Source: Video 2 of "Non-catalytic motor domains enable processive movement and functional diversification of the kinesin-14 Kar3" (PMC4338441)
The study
The authors purify full-length Kar3, a microtubule motor protein, as a heterodimer with its non-motor partner Cik1 or Vik1. They image single motors on microtubules in vitro and ask what the partner's non-catalytic head, which cannot bind or hydrolyse ATP, contributes.

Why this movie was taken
It is part of the basic description of wild-type Cik1–Kar3 and covers fields where microtubules overlap. There are no cells. Kar3 carries a HaloTag labelled with the dye TMR (red). Taxol-stabilised pig-brain microtubules, labelled with HiLyte-647 and fixed to the coverslip, are blue. Microtubule polarity is not marked. ATP is presumably present, but its concentration is not stated for this movie. Single panel, two-colour TIRF microscopy, 100 frames, one every 3 s, with a clock at top left running from 0 to 297 s. Scale bar 5 µm.

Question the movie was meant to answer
How do Cik1–Kar3 motors behave over time on single microtubules and where microtubules overlap, and does their behaviour differ between the two?

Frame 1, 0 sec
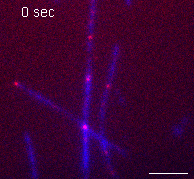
Cik1–Kar3 is a minus-end-directed kinesin-14 with one working motor head. Kar3 binds the microtubule and hydrolyses ATP, while Cik1, joined to it by a coiled coil, contributes a motor-like head with no nucleotide site. In other work, kinesin-14s also bind a second microtubule through their non-motor tails, which lets them crosslink and slide microtubules in spindles. Here the tracks are stabilised and fixed to glass, so motors can move but filaments should not. The experiment asks whether a motor walks, pauses or detaches differently where it can reach two microtubules.

At the start, motors are bound sparsely. TMR-Kar3 forms discrete spots along the long microtubule and its shorter neighbour, and another sits at the outer tip of the oblique microtubule. That could be a motor held at a minus end, but polarity is unmarked. The brightest spot lies where the oblique and long microtubules cross, consistent with several motors gathered there or one bridging both filaments. The long microtubule's tubulin signal strengthens from about its middle spot downward, so a second microtubule probably lies alongside it there, with that spot near its end. A single frame cannot tell walking motors from stalled ones.

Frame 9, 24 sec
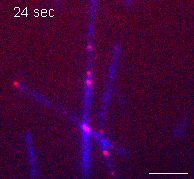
Cik1–Kar3 walks processively, and one-way on tracks with no visible neighbour. On the short microtubule and its bent lower stretch, three motors head toward the same upper end at roughly 110–130 nm/s and a fourth follows at about 75, so that is probably the minus end. The leading one disappears before reaching it, having detached or bleached. Another passes the oblique filament and stays on its own track, so meeting a second microtubule does not necessarily stop a motor.

On the long microtubule, the top motor walks the other way at about 50 nm/s. Near the suspected bundle end, the middle signal resolves into two. One moves up to where the brighter stretch begins and stalls; the other moves down, then back by about 0.6 µm. This suggests an antiparallel pair, with the first motor at the neighbour's minus end and the second perhaps engaging both filaments.

The crossing motor stays put while a newly appeared one closes in along the oblique microtubule, toward the end where a motor remains parked; this supports a minus end there.

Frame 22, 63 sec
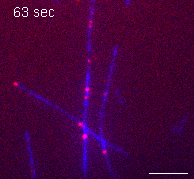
Cik1–Kar3 motors now reverse direction inside the suspected bundle, which strongly suggests that the microtubules there are antiparallel and that a motor can switch between them. The brighter middle signal turns near 30 s, walks up about 1.7 µm to where the brighter tubulin begins, then turns again near 48 s and moves down. The dimmer signal turns at that same edge after pausing there until about 24 s, and passes the brighter one on its way down at about 85 nm/s. Both shift slightly to the same side as they turn at the edge, which favours stepping onto a neighbouring filament. Probably a motor's head or tail grips the neighbour; diffusion, several motors pulling against each other, or a change of stepping direction on one filament, for which other work on Kar3 has given evidence [PMC10281266], are alternatives.

At the crossing, the resident and the newcomer merge and then part. One moves down the long microtubule by about 1 µm and nearly stops. The other lingers about 30 s before leaving along the oblique filament toward the still-occupied tip. A crossing can therefore hold a motor, but the two could not be told apart while merged, so whether either changed filament is unclear.

Elsewhere motors keep one direction: two newcomers descend the long microtubule at roughly 130 nm/s, supporting its minus end below. On the short microtubule, one signal vanished midway while the others walk up at about 70 and 125 nm/s.

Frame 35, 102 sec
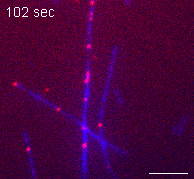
Cik1–Kar3 keeps reversing only where the microtubules seem to be bundled, which strengthens the antiparallel reading. The bright bundle signal walks down about 1.4 µm, turns near 75 s and walks up about 2.5 µm at roughly 90 nm/s. The dimmer one I had descending appears to turn up too, unless the two swapped identities as they merged. A dim signal remains at the turning point, either split off or newly bound.

Motors descending the single stretch at 70–80 nm/s slow at the bundle's upper edge, where upward-moving motors meet them and an elongated cluster builds. Motors probably accumulate here because the neighbour's minus end lies close by and both filaments can be gripped. The bright motor below the crossing creeps at only about 30 nm/s, perhaps for the same reason.

On single tracks, motors on the oblique and short microtubules run steadily one way at about 90 nm/s. The latter passes the oblique filament without pausing, so a crossing only sometimes detains a motor.

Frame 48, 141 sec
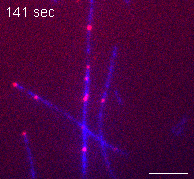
Cik1–Kar3 motors now stream in both directions through the suspected bundle, as expected if each motor walks toward the minus end of one of two antiparallel filaments. The cluster at the bundle's upper edge was only a temporary jam: its motors spread out after about 108 s and most descend, the leading ones at roughly 100 nm/s. The dim motor left at the turning point walks up at about 70 nm/s and apparently passes them, keeping slightly to one side of the descending motors, which argues for a separate track, though signals that merge could have swapped directions.

Higher up, a motor moving at about 100 nm/s catches a slower signal, and together they advance at about 50 nm/s, probably because the slow one blocks the track or they bind each other. Another slows from about 85 to 35 nm/s roughly 1.5 µm before the bundle begins, so a motor can slow with no neighbour visible; a change in the lattice or an undetected partner are guesses. The motor below the crossing nearly stalls.

At lower left, a lone motor reaches its microtubule's end at about 120 nm/s and stays for at least 20 s, so holding on at the minus end probably needs no second filament.

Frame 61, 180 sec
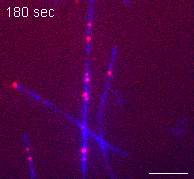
Cik1–Kar3 motors again change direction inside the suspected bundle. A motor walking up at about 60 nm/s reaches the bundle's upper edge at about 153 s and turns back there, still about 0.6 µm short of a descending motor, so contact with that motor did not turn it and the two did not swap identities. It shifts slightly sideways as it turns, as expected if it stepped onto the adjacent filament where its own track ends. It then runs down at about 125 nm/s while the other follows at about 50. Dimmer motors walk up past the descending ones, as expected for antiparallel filaments. The lower bundle signal drifts down, then back up by about 0.6 µm, perhaps held by both filaments.

Below the crossing, a dim motor lands near the stalled one at about 162 s, moves up to it and by 180 s lies below it again, so the second bright tubulin stretch may be an overlap too.

On the oblique microtubule, a motor walks about 80 nm/s to the tip and joins the parked one, so an occupied minus end can hold more than one motor. At lower left, the end-bound motor stays over 50 s in all, then vanishes by detaching or bleaching. Behind it, one newcomer advances at about 55 nm/s while a dimmer one barely moves, so motors can also pause without visible overlap. The short microtubule's motor keeps its direction, averaging about 95 nm/s.

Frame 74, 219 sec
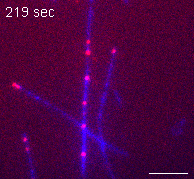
Cik1–Kar3 motors walk in opposite directions past each other in the suspected bundle, and here they use what look like separate, adjacent filaments. The upward walker runs roughly 0.2 µm to one side of the descending ones, as expected for antiparallel microtubules lying side by side. It climbs steadily at about 75 nm/s, meets descending motors at about 192–198 s, reaches the bundle's upper edge by 213 s, then steps back about 0.4 µm. As it turns it moves across to the side used by descending motors, which makes a switch onto the longer filament, where its own track ends, the likeliest reading.

The leading descender slows from about 100 to 75 nm/s as it reaches the crossing, merging with a dim signal there. The bright motor beyond it stays stalled until a small late advance.

At lower left, a brighter walker catches the paused motor, overlaps it for about 15 s, then continues toward the end at about 70 nm/s, leaving a signal of the paused motor's brightness behind. A stalled motor therefore need not block the track, perhaps because the walker uses another protofilament, which weakens my earlier blocking explanation.

On the oblique tip, one of the two motors is lost near 195 s, about 20 s after the second arrived. Another newcomer then nears the still-occupied tip, while the short microtubule's motor comes close to its upper end.

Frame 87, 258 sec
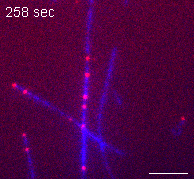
The Cik1–Kar3 motor that had just stepped back at the bundle's upper edge now commits to the downward direction. Its track is unbroken through the turn, and it stays on the side used by descending motors, so a true switch between antiparallel filaments is much more likely. It descends about 2.4 µm, with a fast stretch near 240–246 s, then almost stops about 1.3 µm behind a motor stalled since about 230 s. They are too far apart for direct contact, so each probably engages both filaments. Between them and the crossing, a very dim motor turns up by nearly 1 µm at about 231–243 s and then down again, so the overlap may continue almost to the crossing.

The crossing motor stays held, while the one beyond it resumes at about 45 nm/s, so its stall was reversible. Two motors on the single stretch above keep descending at about 55 and 75 nm/s.

Minus-end residence varies. The short microtubule's motor vanishes within seconds of arriving, but at lower left one holds the end for over 30 s. Behind it, the paused signal brightens by about half near 237 s, so another motor has probably bound there or replaced it. On the oblique tip, two motors merge, then one is lost by detachment or bleaching, and a newly landed motor approaches at about 70 nm/s.

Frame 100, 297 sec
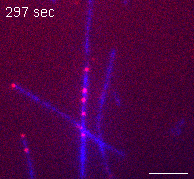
Cik1–Kar3 motors stay bound but make little net progress inside the suspected bundle. One descends at about 75 nm/s, then stalls on the bundle from 285 s. Below it, a motor closes to about 0.5 µm behind the stalled one. It holds there, then moves back up about 0.5 µm as the other creeps down, as expected if motors can grip either of two antiparallel filaments. Stalling is not confined to the bundle: the next motor above, more than 1 µm short of its edge, also stops for about 10 s before moving on.

The crossing motor, held for about 50 s, is released down the long microtubule by about 1.5 µm, then slips back about 0.5 µm. A signal remains at the crossing; a faint one had been fixed there since about 66 s, and it now looks somewhat brighter, either split off or newly bound.

On the oblique microtubule, a motor joins the tip, then one is lost. Another appears mid-track, moves about 0.8 µm and vanishes. At lower left, the end-bound motor now exceeds 70 s.

Overall, reversal marks the overlaps, and crossings can hold a motor. Stalling alone does not mark them, because it also occurs on apparently single tracks. Residence at ends can last as long, bleaching limits comparison, and polarity remains inferred.

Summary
Cik1–Kar3 lands sparsely from solution, walks processively along fixed microtubules, probably toward the minus end, and may hold on there. Kar3 supplies the ATP-driven stepping; Cik1 contributes a head without a nucleotide site. In other work on the kinesin-14 Ncd, the tails bind a second microtubule [PMC5992172].

By 24 s, motors on apparently single tracks ran one way, and over the movie mostly at 50–130 nm/s. By 63 s, one in the brighter stretch of the long microtubule had reversed twice, a second had turned at that stretch's upper edge, and two motors that met at the crossing had left on different filaments. Motors jammed at the upper edge around 102 s, then dispersed. Opposing traffic continued through 141–219 s, with upward walkers running nearly 0.2 µm to one side of descending ones, and motors crossing to the other side as they turned at the upper edge. By 258–297 s, several motors stalled or moved back and forth there, while the crossing released a motor held for about 50 s. The oblique microtubule's tip was occupied throughout, although motors joined and were lost. All this fits an antiparallel bundle in which motors change filament, but polarity remains inferred.

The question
The movie answers this partly. On single microtubules, motors mostly keep one direction, then reach an end or disappear, as the short microtubule's motor does between 141 and 258 s. In the suspected bundle they reverse and move both ways (63, 102, 180 and 297 s), and the side-by-side tracks make a change of filament likelier than a change of stepping direction on one filament, which other work suggests Kar3 may also do [PMC10281266]. Crossings can hold motors (0–63 and 216–267 s), but others pass without pausing (24, 102 s), and rerouting is not shown, because the motors that parted at the crossing had merged first. Behaviour therefore differs, with overlap favouring reversal more clearly than slowing or stalling, which also happened on apparently single tracks (126–141, 180 and 282–291 s). The bundle is inferred from tubulin brightness and motor tracks, merging signals can swap identities, bleaching limits residence times, and one field gives few motors and no statistics.

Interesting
1. A motor on the lower-left microtubule barely moves from about 162 s to the end, though another overtakes it. It could be inactive, held by its tail or by Cik1's head, or stuck to a defect or the glass. The pause is clear, its cause unknown. Its signal brightens by about half near 237 s, so a second motor probably joined or replaced it, which would point to something about that site. Tail-deleted motors and varied ATP would help separate these.

2. Probable minus ends hold motors for seconds to over 70 s, sometimes more than one. On the oblique tip, each motor that joined was followed within about 3–20 s by the loss of one, leaving roughly one motor's signal. This could mean end recognition with limited room, or simply slow release when the track runs out. I am moderately confident in the holding. Polarity-marked microtubules, with dwell times corrected for bleaching, would test it.

3. Crossings hold some motors and let others pass. The outcome may depend on which protofilament the motor follows, the gap between filaments, or how many motors share a spot. The selectivity is fairly clear, its cause a guess. Counting bleaching steps and measuring filament height at crossings would test these ideas.

